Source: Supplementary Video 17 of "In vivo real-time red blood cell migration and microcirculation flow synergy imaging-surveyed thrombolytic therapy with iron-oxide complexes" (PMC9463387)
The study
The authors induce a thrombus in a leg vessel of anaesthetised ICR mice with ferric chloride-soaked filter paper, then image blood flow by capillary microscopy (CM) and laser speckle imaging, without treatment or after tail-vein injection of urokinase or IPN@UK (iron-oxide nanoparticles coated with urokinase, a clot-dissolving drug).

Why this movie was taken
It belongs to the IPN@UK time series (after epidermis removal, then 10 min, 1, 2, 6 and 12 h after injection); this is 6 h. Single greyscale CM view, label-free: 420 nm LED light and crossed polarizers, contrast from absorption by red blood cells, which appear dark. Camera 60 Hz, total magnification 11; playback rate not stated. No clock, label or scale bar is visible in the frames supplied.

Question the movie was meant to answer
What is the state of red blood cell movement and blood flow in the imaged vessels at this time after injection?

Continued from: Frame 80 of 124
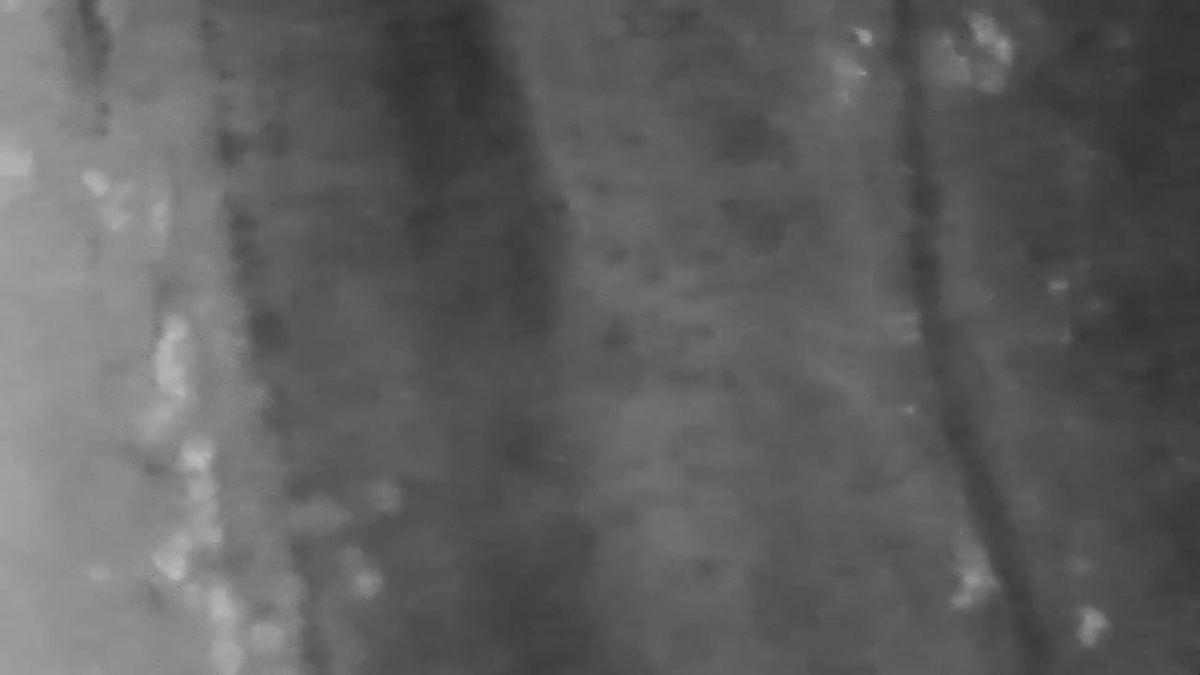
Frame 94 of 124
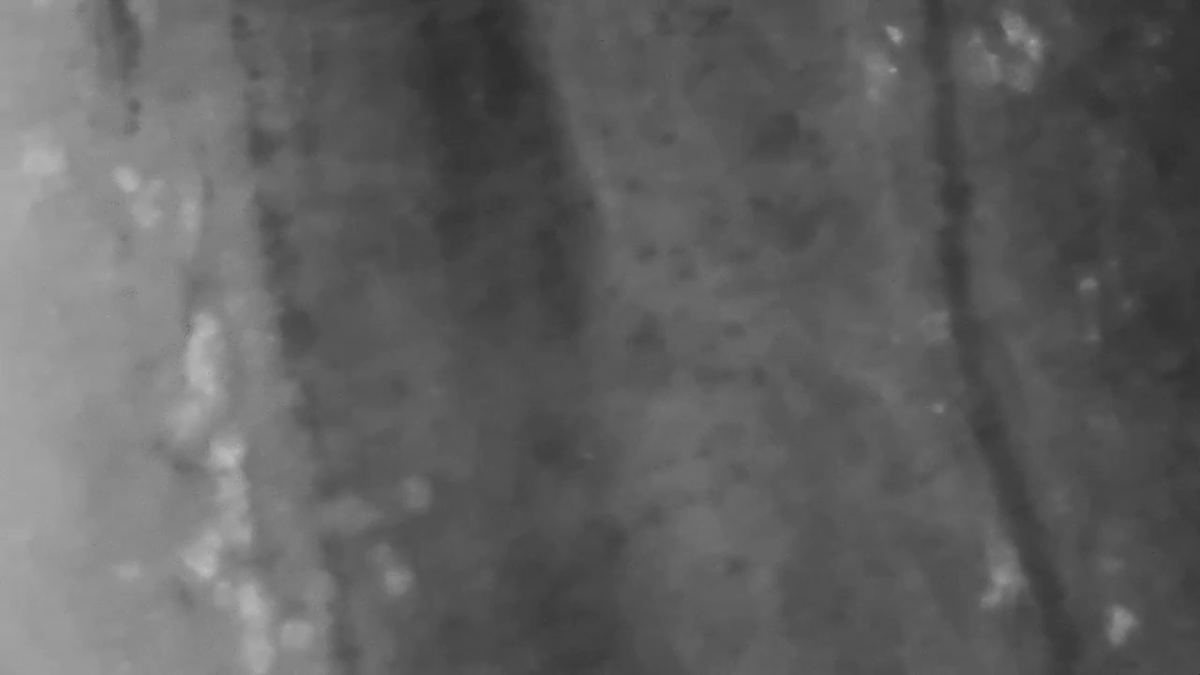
As the jolt from frame 75 dies away by about frame 82, red-cell movement on the broad vessel's dense side becomes visible again. During the pause that follows, a faint darker packet advances along this side, in the same direction and at about the same pace as the earlier ones, roughly a sixth of the narrow vessel's width per frame. The tissue between the vessels shows no matching movement, so this supports a continuing stream.

The vascular bed only creeps until about frame 89, before a new sideways shift builds, fastest between frames 92 and 94. It continues in the same direction with no recoil yet; repeated twitches, breaths or movement of the microscope remain possible.

During the pause, the smeared specks between the vessels become compact again in their old arrangement, confirming that the frame 80 smearing was motion blur. The narrow vessel's darker stretches keep their places, and no red-cell cluster or plasma gap advances past them. The clumps on the broad vessel's far edge keep their order. Neither refilling nor clot breakdown is visible.

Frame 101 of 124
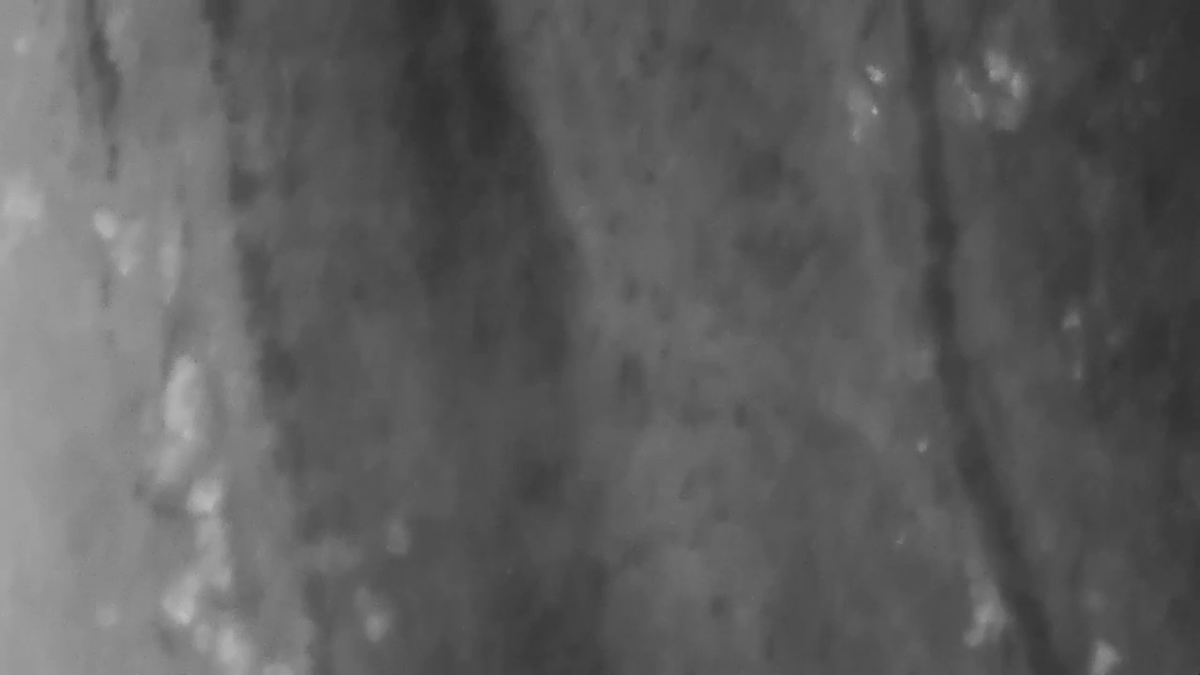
The vascular bed reverses direction: it is still moving sideways at frame 95, then from frame 96 swings back while sliding along the vessels. The slide makes a first step at frame 96, slows, and is fastest from frames 99 to 101; by then the sideways return amounts to nearly three quarters of the narrow vessel's width. A sustained return fits elastic recoil of the leg, but also a change in how the microscope is being moved. The tissue near the broad vessel's far edge travels slightly farther than that beside the narrow vessel, suggesting mild rotation.

Because this slide follows the vessels, it could pass for blood flow. However, the far-edge clumps and the specks between the vessels move along with it, and by frame 101 those specks are stretched lengthwise too. The lengthwise streaks in the broad vessel are therefore best read as motion blur, and they run opposite to the packets followed earlier on its dense side. The narrow vessel's column remains unbroken, with no red-cell movement separable from the tissue's.

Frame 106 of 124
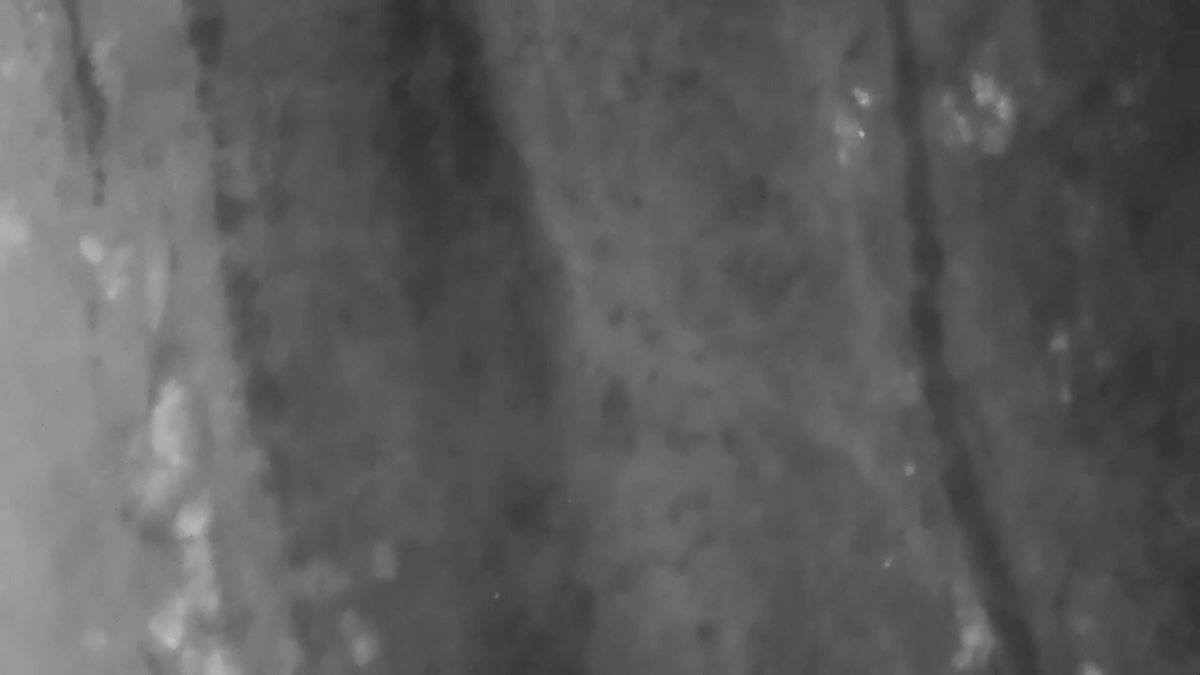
The slide of the vascular bed dies away. Over the first three frames it moves on along the vessels and further back sideways, then it slows to a creep by frames 105 to 106. Both vessels, the far-edge clumps and the tissue specks travel by nearly the same amount, so this is close to rigid transport, the end of the same movement of leg or microscope, with little of the rotation suggested at frame 101.

As the tissue slows, the lengthwise streaks shorten and the specks between the vessels become compact again. This supports reading those streaks as motion blur, not as red cells streaming along the broad vessel. The narrow vessel's small darker bulges sharpen in their old places relative to neighbouring tissue, so they are probably wall shape or held cells. Its red-cell column stays unbroken, and the broad vessel's denser side looks unchanged. No clot breakdown or refilling is visible, and the interval is too short and blurred to test whether the stream on that side continues.

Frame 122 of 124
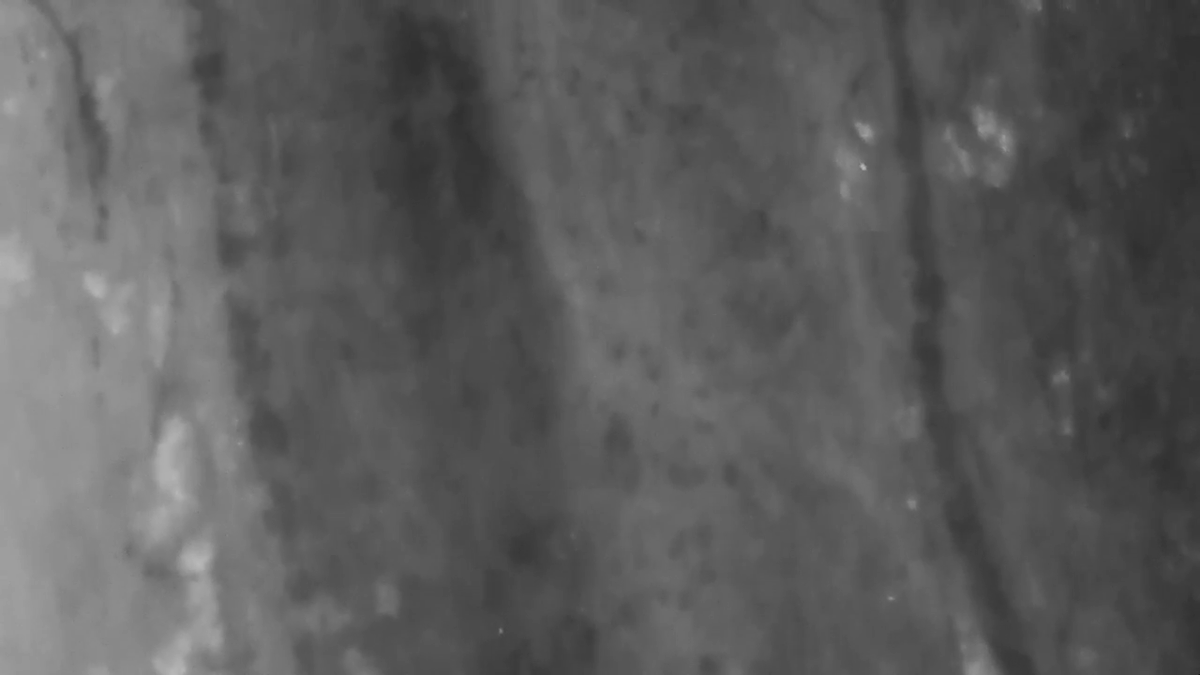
The vascular bed pauses, then slides again, this time almost purely along the vessels. It hardly moves until about frame 111, slides in steps through frame 119 and has nearly stopped by frame 122, through movement of the leg or of the microscope. The narrow vessel, the far-edge clumps and the specks between the vessels move by nearly the same distance, so the rotation suggested at frame 101 does not recur.

This lengthwise slide could pass for red-cell flow. However, the narrow vessel's wider stretch and a dark patch inside the broad vessel keep their places relative to the nearby specks, so both are carried by the tissue and not by plasma. They are probably local vessel shape, held red cells or overlying tissue. Beyond this shared motion, any drift on the broad vessel's dense side is no clearer than in the tissue between the vessels, so the stream seen earlier cannot be confirmed here.

The slide also exposes more of the dense side, which looks paler at its newly visible end. That is probably existing unevenness coming into view, not clearing of clot. The narrow vessel's column is unchanged, and uniform or fast flow within it is still possible.

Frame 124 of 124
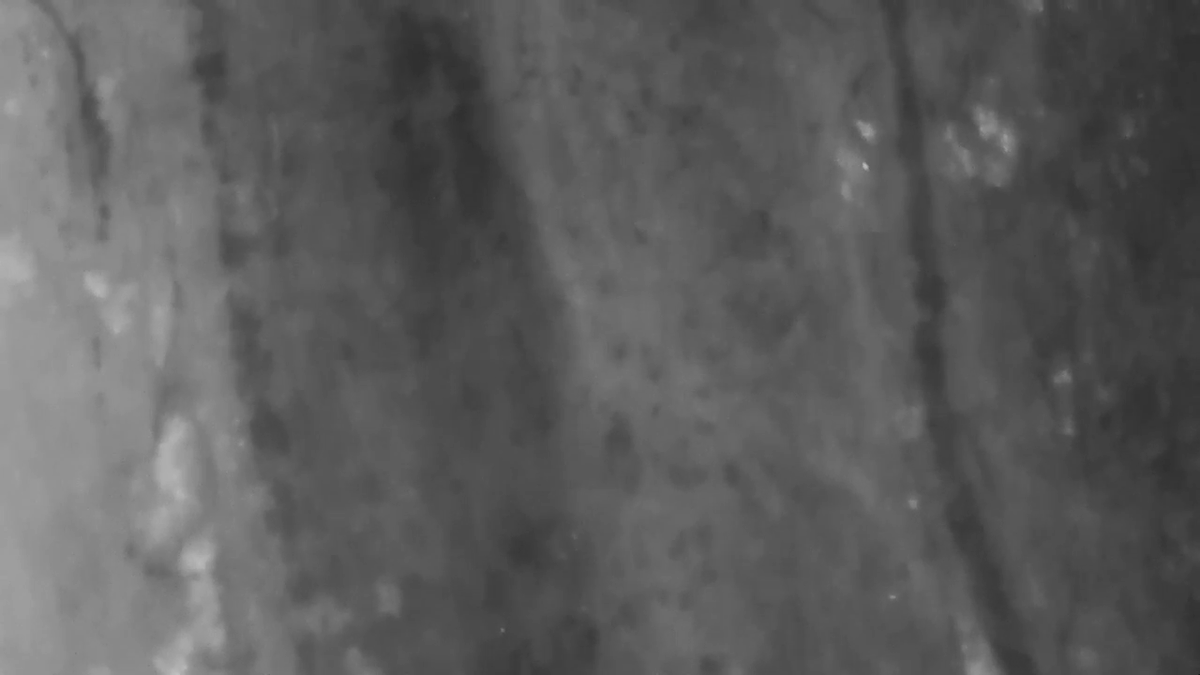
The vascular bed has come to rest after its slide, and it barely moves over these last two frames. The specks between the vessels and the broad vessel's mottling look slightly crisper as residual motion blur fades, so this is not refilling. The far-edge clumps, the broad vessel's dense side and the narrow vessel's wider stretch all keep their places, and two frames are too few to follow a packet.

Across the movie, the large movements are of the whole view, through the leg or the microscope. Beneath them, faint darker packets travelled one way along the broad vessel's dense side in the steadier stretches (about frames 14–28, 46–62, 65–76 and 82–93), so blood there is most likely flowing. The narrow vessel stays filled with red cells throughout, but filling alone does not show that blood is moving. The rest of the broad vessel stays patchy and could hold residual clot, slower blood or overlying tissue. Flow on one side does not show that IPN@UK restored it, and the 6 h label is uncertain because frames 43 to 124 also appear in the 2 h video.

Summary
Red cells carry haemoglobin, which darkens vessels at 420 nm; in this model, urokinase should activate plasmin, dissolve fibrin and let them move again. Throughout frames 1–124, a narrow vessel holds an unbroken red-cell column of steady calibre. A broader band, probably a larger vessel, stays unevenly filled, densest on the side facing the narrow vessel, with dark clumps along its far edge.

Along that dense side, faint darker packets slip past the fixed wall, always in one direction, in the steadier stretches: about frames 14–28, 46–62, 65–76 and 82–93. The clearest advances about a sixth of the narrow vessel's width per frame. These are most likely red-cell-rich portions of flowing blood.

Larger movements carry the whole view: jolts at about frames 5–14, 25–34 (with a rebound), 75–82 and 91–95, then slides along the vessels at 96–106 and 111–119. The leg or the microscope may be moving; the paper's other movies examined also pan. Specks streak in the direction of these shifts (frames 30, 101) and become compact at rest (46, 106), so those streaks are not flowing cells. No clot breakdown or refilling is visible. At 60 Hz the recording would span about 2 s, far too short to follow lysis; playback rate is unstated.

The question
The movie answers partly: blood is most likely moving along the dense side of the broad vessel. A packet is followed over frames 46–62 while the tissue outside only wobbles, and the tissue between the vessels shows no matching one-way stream. The signal is faint, but the 12 h movie of what looks like the same site shows the same side flowing the same way much more clearly. After frame 95 the stream cannot be separated from tissue motion. The narrow vessel is continuously filled, with no gap marking a blockage, but no cluster or plasma gap advances through it; a dense, uniform or fast stream could look unchanged, so neither flow nor stasis is shown there. The broad vessel's paler part could be clot, slower blood or overlying tissue.

Whether this is flow restored by IPN@UK cannot be judged without the same vessel before treatment. The time is also uncertain: frames 43–124 are the same footage as frames 1–82 of the video labelled 2 h, so the two are not independent time points.

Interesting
1. The broad vessel's pale part is no darker than the much narrower vessel in places (frames 1, 78), although a full, wider vessel should absorb more light. Moving packets appear only on its dense side. The vessel may carry one perfused stream beside cell-poor plasma or clear clot, or the pale part may lie deeper or not be vessel. The contrast is clear, the cause uncertain. Depth-resolved imaging with a plasma dye and labelled fibrin would test this.

2. Dark clumps bead the broad vessel's far edge and keep their order through repeated jolts. They could be red cells held at an injured wall, a fine vessel alongside it, or fixed tissue. I am fairly sure they are stationary, unsure what they are. Histology for red cells, platelets and endothelium would help.

3. Beyond that edge, a fine dark process tapers and breaks into pieces (frames 78, 101, 124). It may be a small vessel with an interrupted red-cell column, through stasis or low red-cell supply, or one leaving focus. Confidence is low. Plasma dye and motion-corrected cell tracking, before and after treatment, could distinguish these.

